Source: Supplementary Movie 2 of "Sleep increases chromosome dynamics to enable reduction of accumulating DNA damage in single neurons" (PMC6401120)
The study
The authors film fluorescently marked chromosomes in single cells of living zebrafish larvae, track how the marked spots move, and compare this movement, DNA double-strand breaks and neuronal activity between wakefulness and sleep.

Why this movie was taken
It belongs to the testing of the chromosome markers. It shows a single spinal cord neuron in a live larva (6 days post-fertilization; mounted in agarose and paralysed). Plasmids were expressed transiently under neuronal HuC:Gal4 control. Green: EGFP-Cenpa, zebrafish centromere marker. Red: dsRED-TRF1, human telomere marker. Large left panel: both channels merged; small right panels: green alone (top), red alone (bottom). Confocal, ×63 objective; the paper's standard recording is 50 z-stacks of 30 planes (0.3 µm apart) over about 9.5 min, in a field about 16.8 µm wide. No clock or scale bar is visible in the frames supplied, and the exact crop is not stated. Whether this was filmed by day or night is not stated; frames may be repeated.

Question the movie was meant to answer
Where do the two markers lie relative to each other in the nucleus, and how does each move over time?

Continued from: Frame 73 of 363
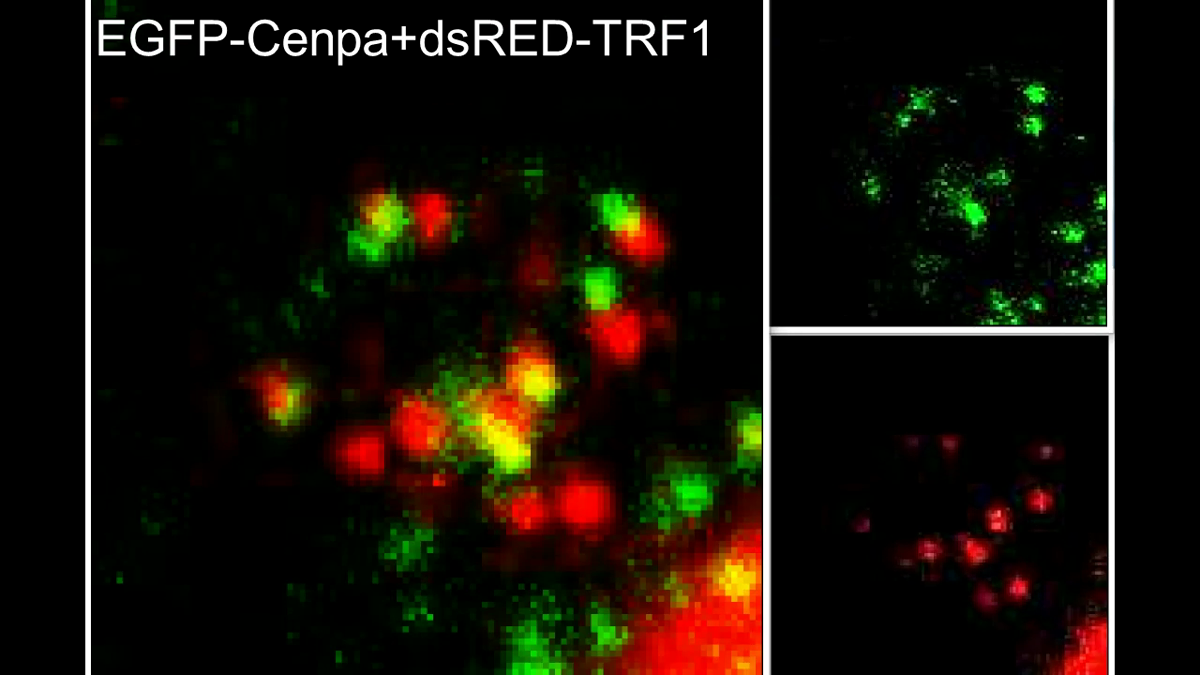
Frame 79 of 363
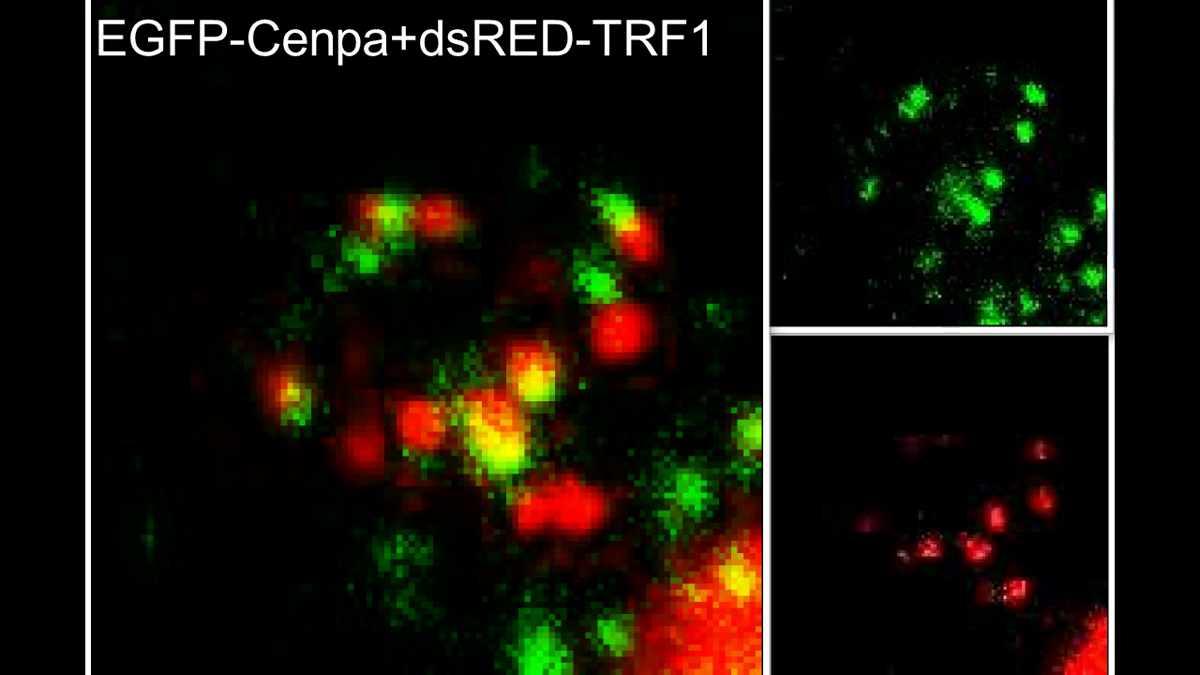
The chromosomes show no new event here: the three merged positions are those of frames 1–6. The telomere pair below the central group therefore repeats the approach already seen at the movie's opening, with its two TRF1 foci slightly apart, then touching, then forming one elongated body. It cannot be counted as another meeting, although it fits confined random motion as before. The same holds for the far paired Cenpa foci, which separate as the rounded TRF1 focus near the opposite edge moves slightly away from its Cenpa neighbour.

Seeing the stretch again helps with one point. Opposite changes at the same time, some loci closing while others part, argue against whole-nucleus drift or global compaction. The TRF1 focus between the outermost pair and the central group dims stepwise while its brighter neighbour seems constant. That neighbour's core is saturated, however, so it would hide a similar loss, and bleaching explains the dimming at least as well as movement in depth. Marker mobility remains unranked.

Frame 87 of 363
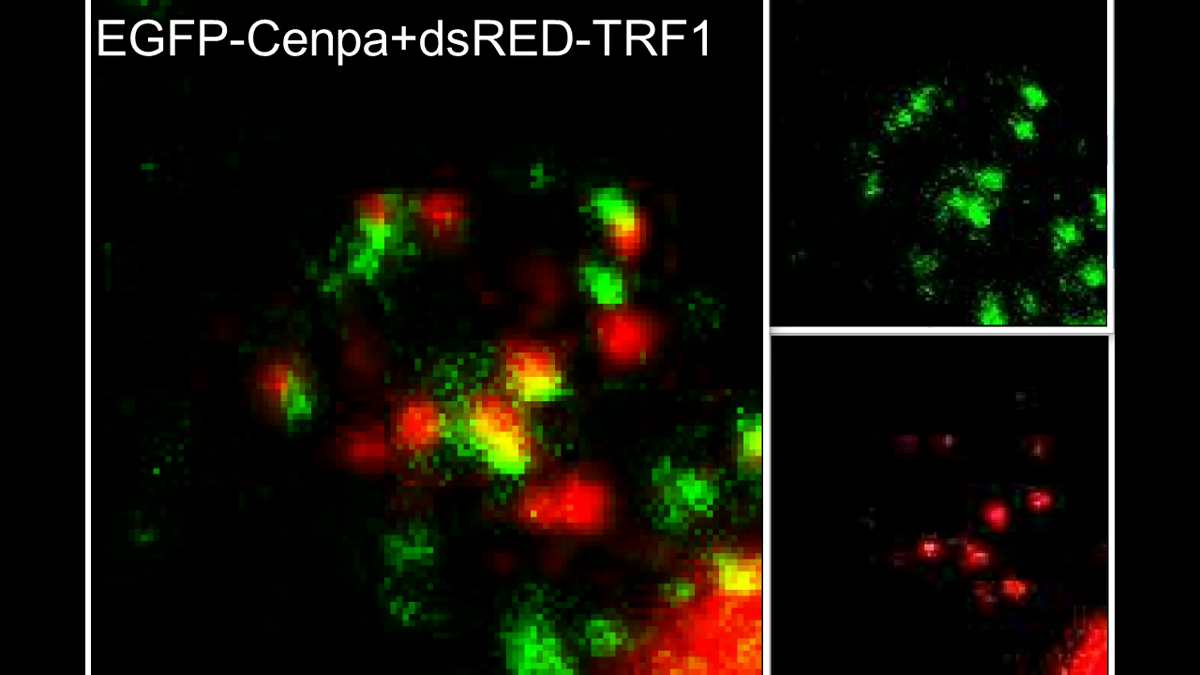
The loci replay frames 6–12, so nothing here is independent of what was described then. The telomere pair below the central group goes from one shared TRF1 body to two foci joined at most by a faint neck, then closes again with one side dimmer. Within a single pass this reversal takes only two successive positions, which fits two chromosome ends tethered close together and colliding by chance, and suggests that sampling misses many encounters.

Centromere loci rearrange in the same stretch. The far paired Cenpa foci become one continuous streak, probably loci shifting within a loose cluster, while Cenpa slides off the TRF1 it covered and a gap opens to the next TRF1 focus. In the outermost pair, Cenpa and TRF1 go from overlapping to side by side.

TRF1 in the smaller central pair lengthens away from Cenpa, then compacts, and the rounded TRF1 focus beyond it lengthens similarly at the same moment, so brief movement during the scan could explain both. No locus leaves its neighbourhood.

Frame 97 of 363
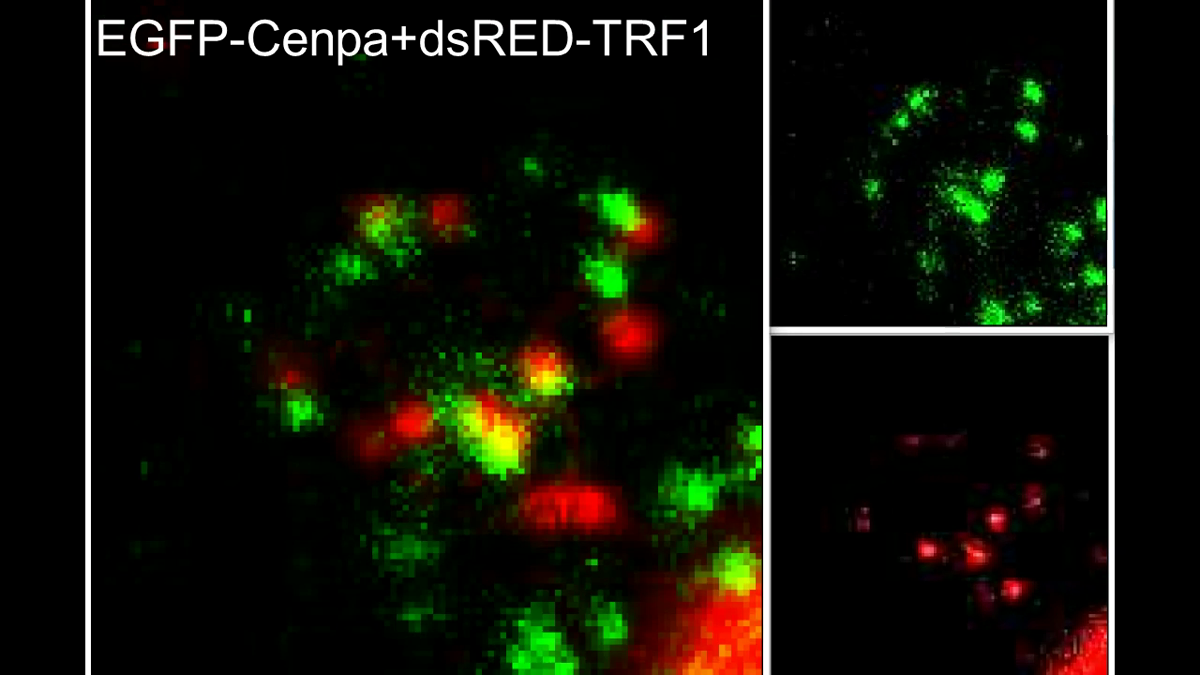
The chromosomes repeat the positions of frames 12–24. Centromere loci separate in this stretch: the far Cenpa streak holds at first, then resolves into two foci, while Cenpa moves back over the TRF1 it had slid off. This supports distinct loci shifting within a loose neighbourhood rather than a lasting fusion. Near the opposite edge, Cenpa and TRF1 go from partial overlap to side by side early on, then close again.

The smaller central pair first overlaps almost fully, then stretches towards end to end, then draws together, whereas the larger body beside it stays overlapped. The telomere pair below the central group remains in contact throughout, and its final lengthening coincides with striping of the TRF1 signal, so motion during the scan may exaggerate it.

Faint TRF1 foci fade, including the one I thought was moving in depth. TRF1 over the whole nucleus falls by about a quarter while Cenpa holds, so bleaching of the telomere marker is the likelier main cause. Tethered random motion still suffices, and the repetition adds no new test of it.

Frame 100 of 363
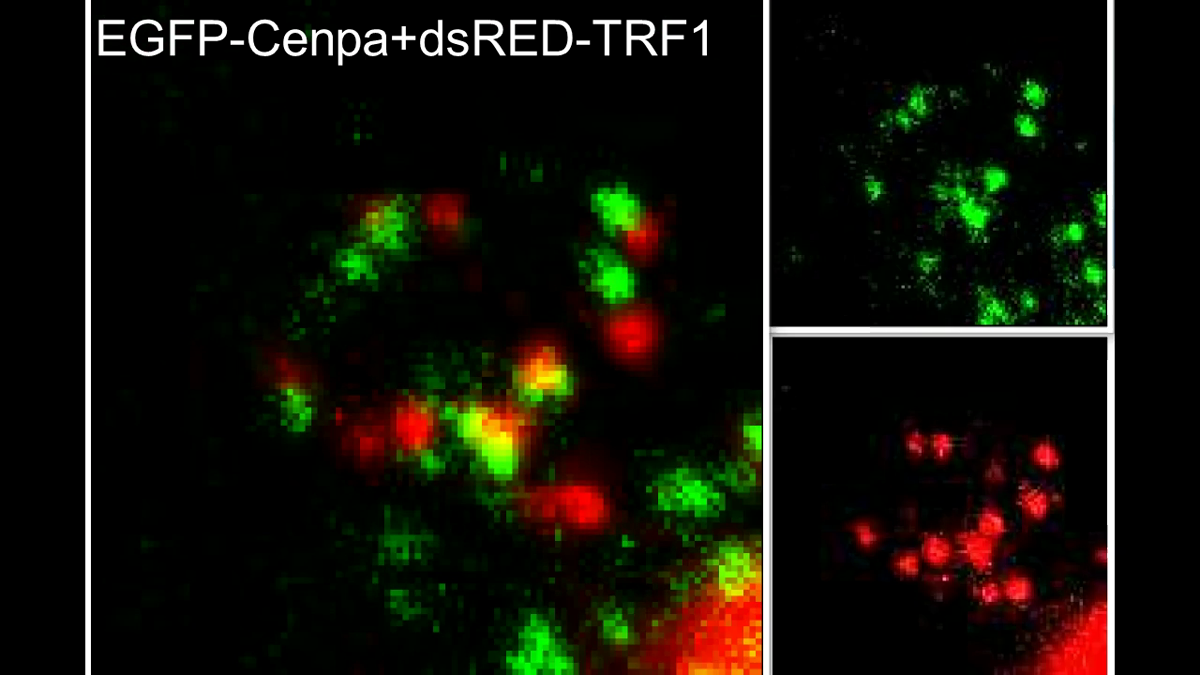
The far paired centromere loci draw closer, their Cenpa foci now joined by signal along the gap, while the TRF1 beside them covers less of the Cenpa. In the larger central body, Cenpa and TRF1 shift from broad overlap towards lying flank to flank. Below it, the telomere pair's long, striped TRF1 body becomes one bright focus with a dim neighbour, so scan motion probably did exaggerate its length. This single step is the one the merge already showed from frame 24 to 27, so it confirms those shifts without adding to them. All stay local.

The telomeres have not suddenly bound more TRF1: the TRF1-only view brightens in one step while the merge barely changes. Foci lost from that view return round and bright at familiar sites, including the fading one beside the central group. That view last jumped 76 frames earlier, close to the merge's own repeat interval, so it too has restarted, out of step with the merge. Bleaching during each pass thus explains much of the fading, and brightness cannot be read as telomere occupancy.

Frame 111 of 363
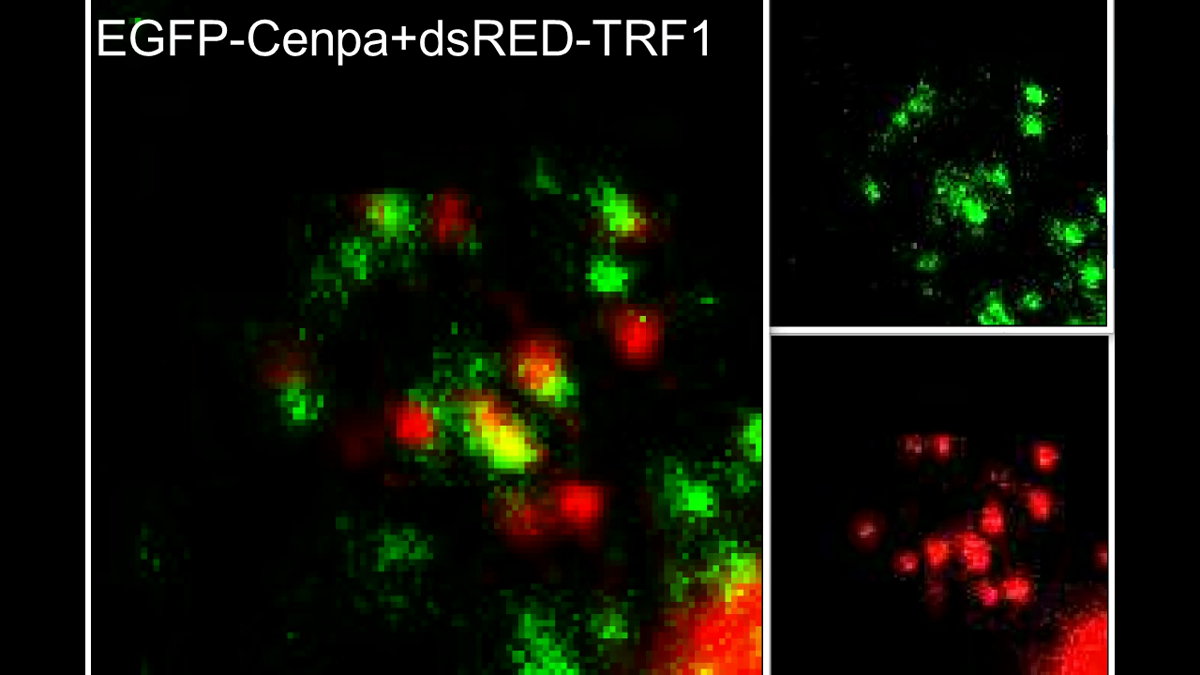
The central centromere and telomere loci rearrange in opposite ways: Cenpa and TRF1 in the larger body go from flank to flank to overlapping along most of its length, while in the smaller pair TRF1 shifts towards one end and Cenpa towards the other. Neighbours less than a few focus widths apart thus do not move as one rigid block, as expected of separately tethered chromatin. These are the positions of frames 27–35 again, so they are the same movements and not a second example.

In this stretch the far paired Cenpa foci merge into a streak and then part, with Cenpa returning over TRF1. Near the opposite edge, the rounded TRF1 focus separates from one Cenpa focus as another Cenpa focus overlaps its own TRF1 neighbour more. The telomere pair below the central group resolves into two unequal lobes that still touch.

TRF1 in the outermost pair nearly vanishes, then partly returns, which steady bleaching alone cannot explain, so movement in depth or noise must contribute. All shifts are local.

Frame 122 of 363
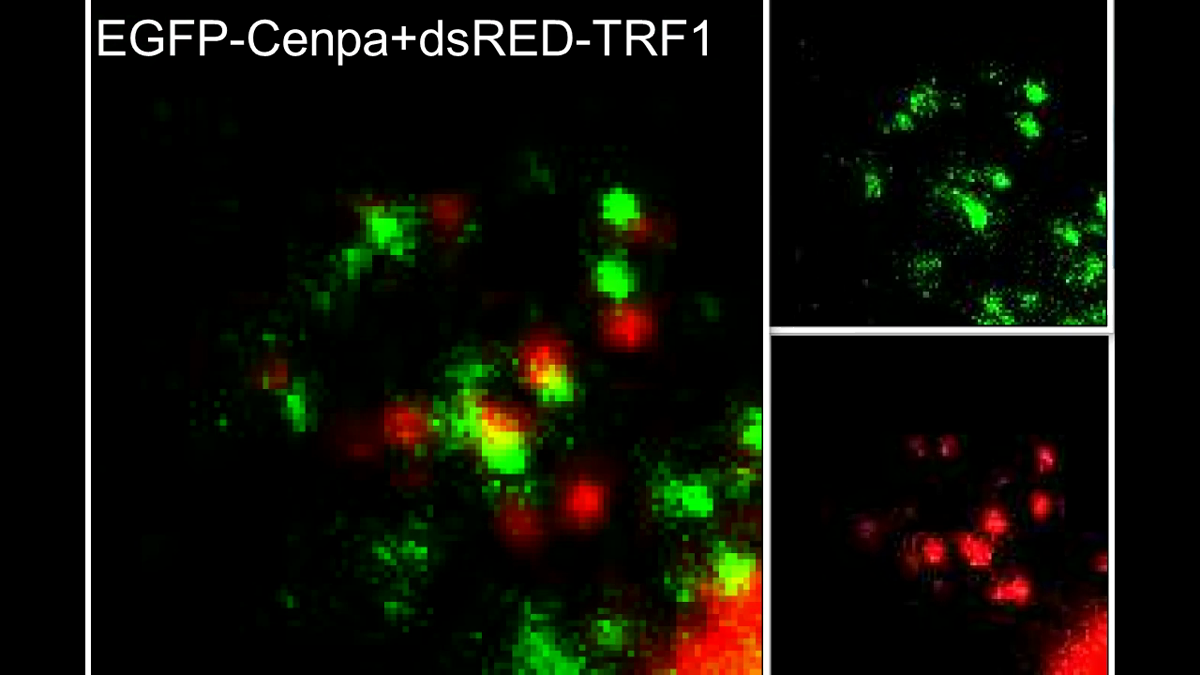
The telomeres and centromeres run through frames 35–47 again. The two telomere foci below the central group part, their shared TRF1 body splitting with a dark gap at the first position; the gap narrows later, and they end clearly separate. Near the edge, the rounded TRF1 focus nears its Cenpa neighbour, backs off, then returns and touches it. Such uncoordinated approaches and retreats fit independently tethered loci moving at random, but this is the separation already described, not a further one.

The larger central body returns to its polarised form, with Cenpa protruding at one end, and holds it. The smaller pair keeps the same order throughout, TRF1 at one end and Cenpa at the other. Because TRF1 lies on the other side of Cenpa in the edge pair, a uniform channel offset cannot explain this.

The far paired Cenpa foci rejoin as a streak. TRF1 in the outermost pair stays faint and only partly recovers. At one position TRF1 brightens throughout the field, so single brightenings cannot be read locus by locus. Nothing here ranks the markers' mobility.

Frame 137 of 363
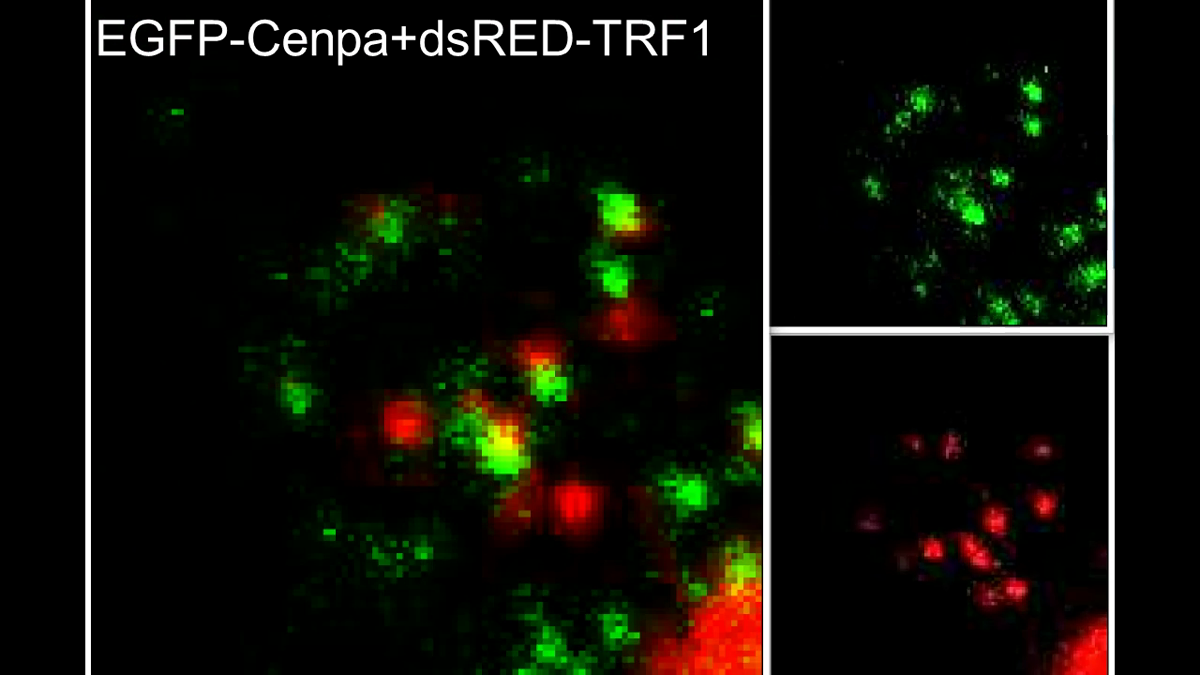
The loci repeat frames 47–61, so these are the same movements seen before. In a pair at the nucleus's edge, Cenpa goes from lying beside its TRF1 neighbour to overlapping it, and stays overlapped through later positions. Meanwhile the smaller central pair loses overlap until TRF1 and Cenpa lie nearly end to end. In both, TRF1 shifts the same way relative to Cenpa, so a small drift between the two channels may contribute to this apparent opposition. The larger body does not follow the same course: its spacing varies while Cenpa stays at the same end, which favours real local rearrangement as well.

The two telomere foci below the central group touch, part with a gap, then close partly, the reversible encounter already described. TRF1 in the outermost pair vanishes, returns and vanishes while Cenpa persists, so depth or noise is likelier than TRF1 unbinding. The final dim, flattened look of the rounded edge TRF1 focus is probably blur during recording.

All positions stay local, consistent with tethered random motion; neither marker is clearly more mobile.

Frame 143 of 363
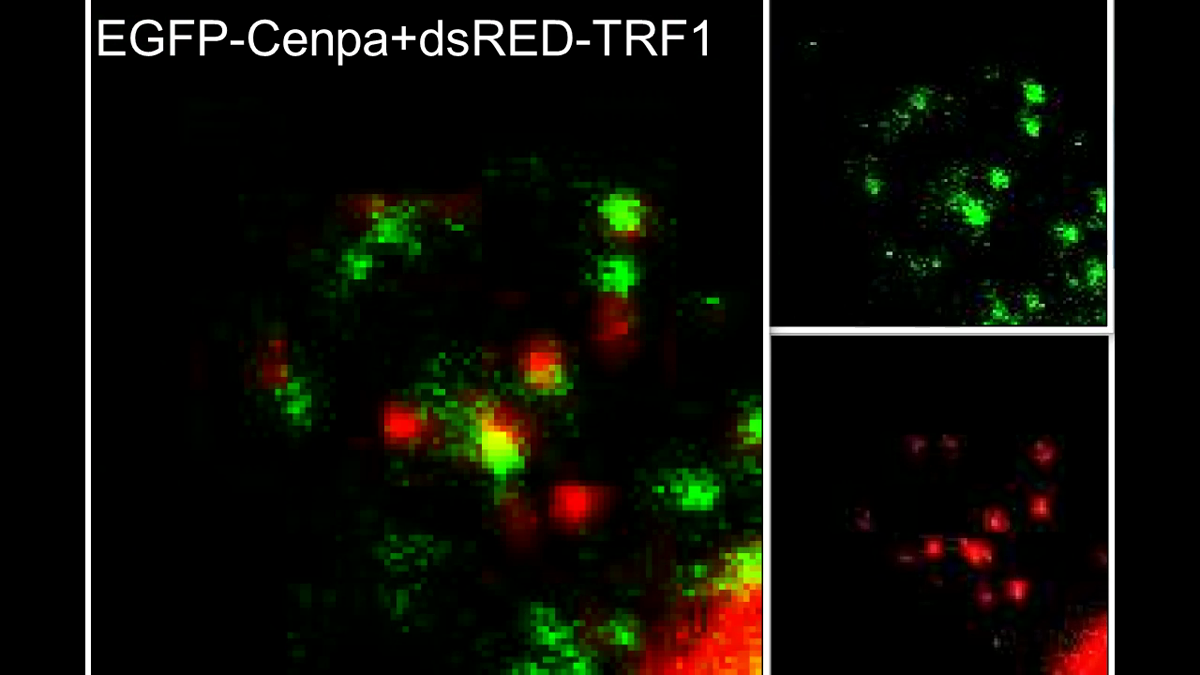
The smaller central pair contracts, showing the stretch-and-return behaviour expected of loci on a flexible link or in adjacent clusters. TRF1 and Cenpa go from nearly end to end to partly overlapping, then to mostly overlapping. The larger body beside it does not follow: its overlap first shrinks, leaving Cenpa dominant at the usual end, and then recovers, so that orientation survives while the spacing fluctuates. These two positions are those of frames 61–69 again, so this is the contraction described then.

Below the central group, the two TRF1 foci press together and then part with a dark gap. The far Cenpa streak resolves into two foci, which draw partly together.

In the outermost pair, TRF1 reappears beside Cenpa, on the side facing away from the nuclear interior. This supports depth or noise as the cause of its disappearance, rather than unbinding. The flattened edge TRF1 focus becomes rounder at the next position, supporting recording blur. Both shifts are local and add nothing to a comparison of mobility.

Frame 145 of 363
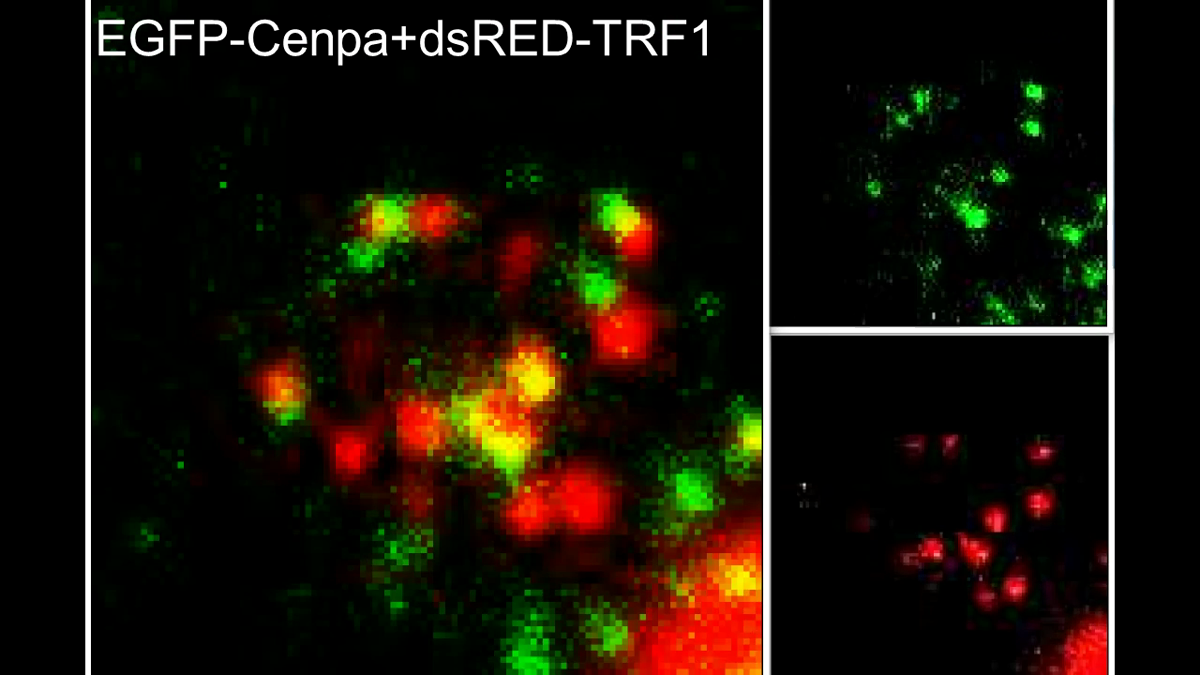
The loci have not jumped here: the merged recording restarts, as it did at frame 72. TRF1 foci in the merge brighten all at once, and the arrangement is that of 73 frames ago: overlapping outermost pair, nearly fully overlapping smaller central pair, and one far Cenpa focus displaced inward. Telomere binding need not have changed; the brighter start points to bleaching during each pass, with depth and noise adding flicker. The TRF1-only view brightens only slightly, but it is at a different point in the recording.

This step again compares the recording's end with its beginning. Over the pass, Cenpa and TRF1 in the outermost pair went from overlapping to offset, and the far Cenpa focus moved outward relative to its partner. Yet the clearly trackable foci finished within one focus width of where they began, most within about half. That supports confinement better than step-to-step jiggling does.

The two passes match position for position, so the events since frame 72 are replays and not independent encounters.

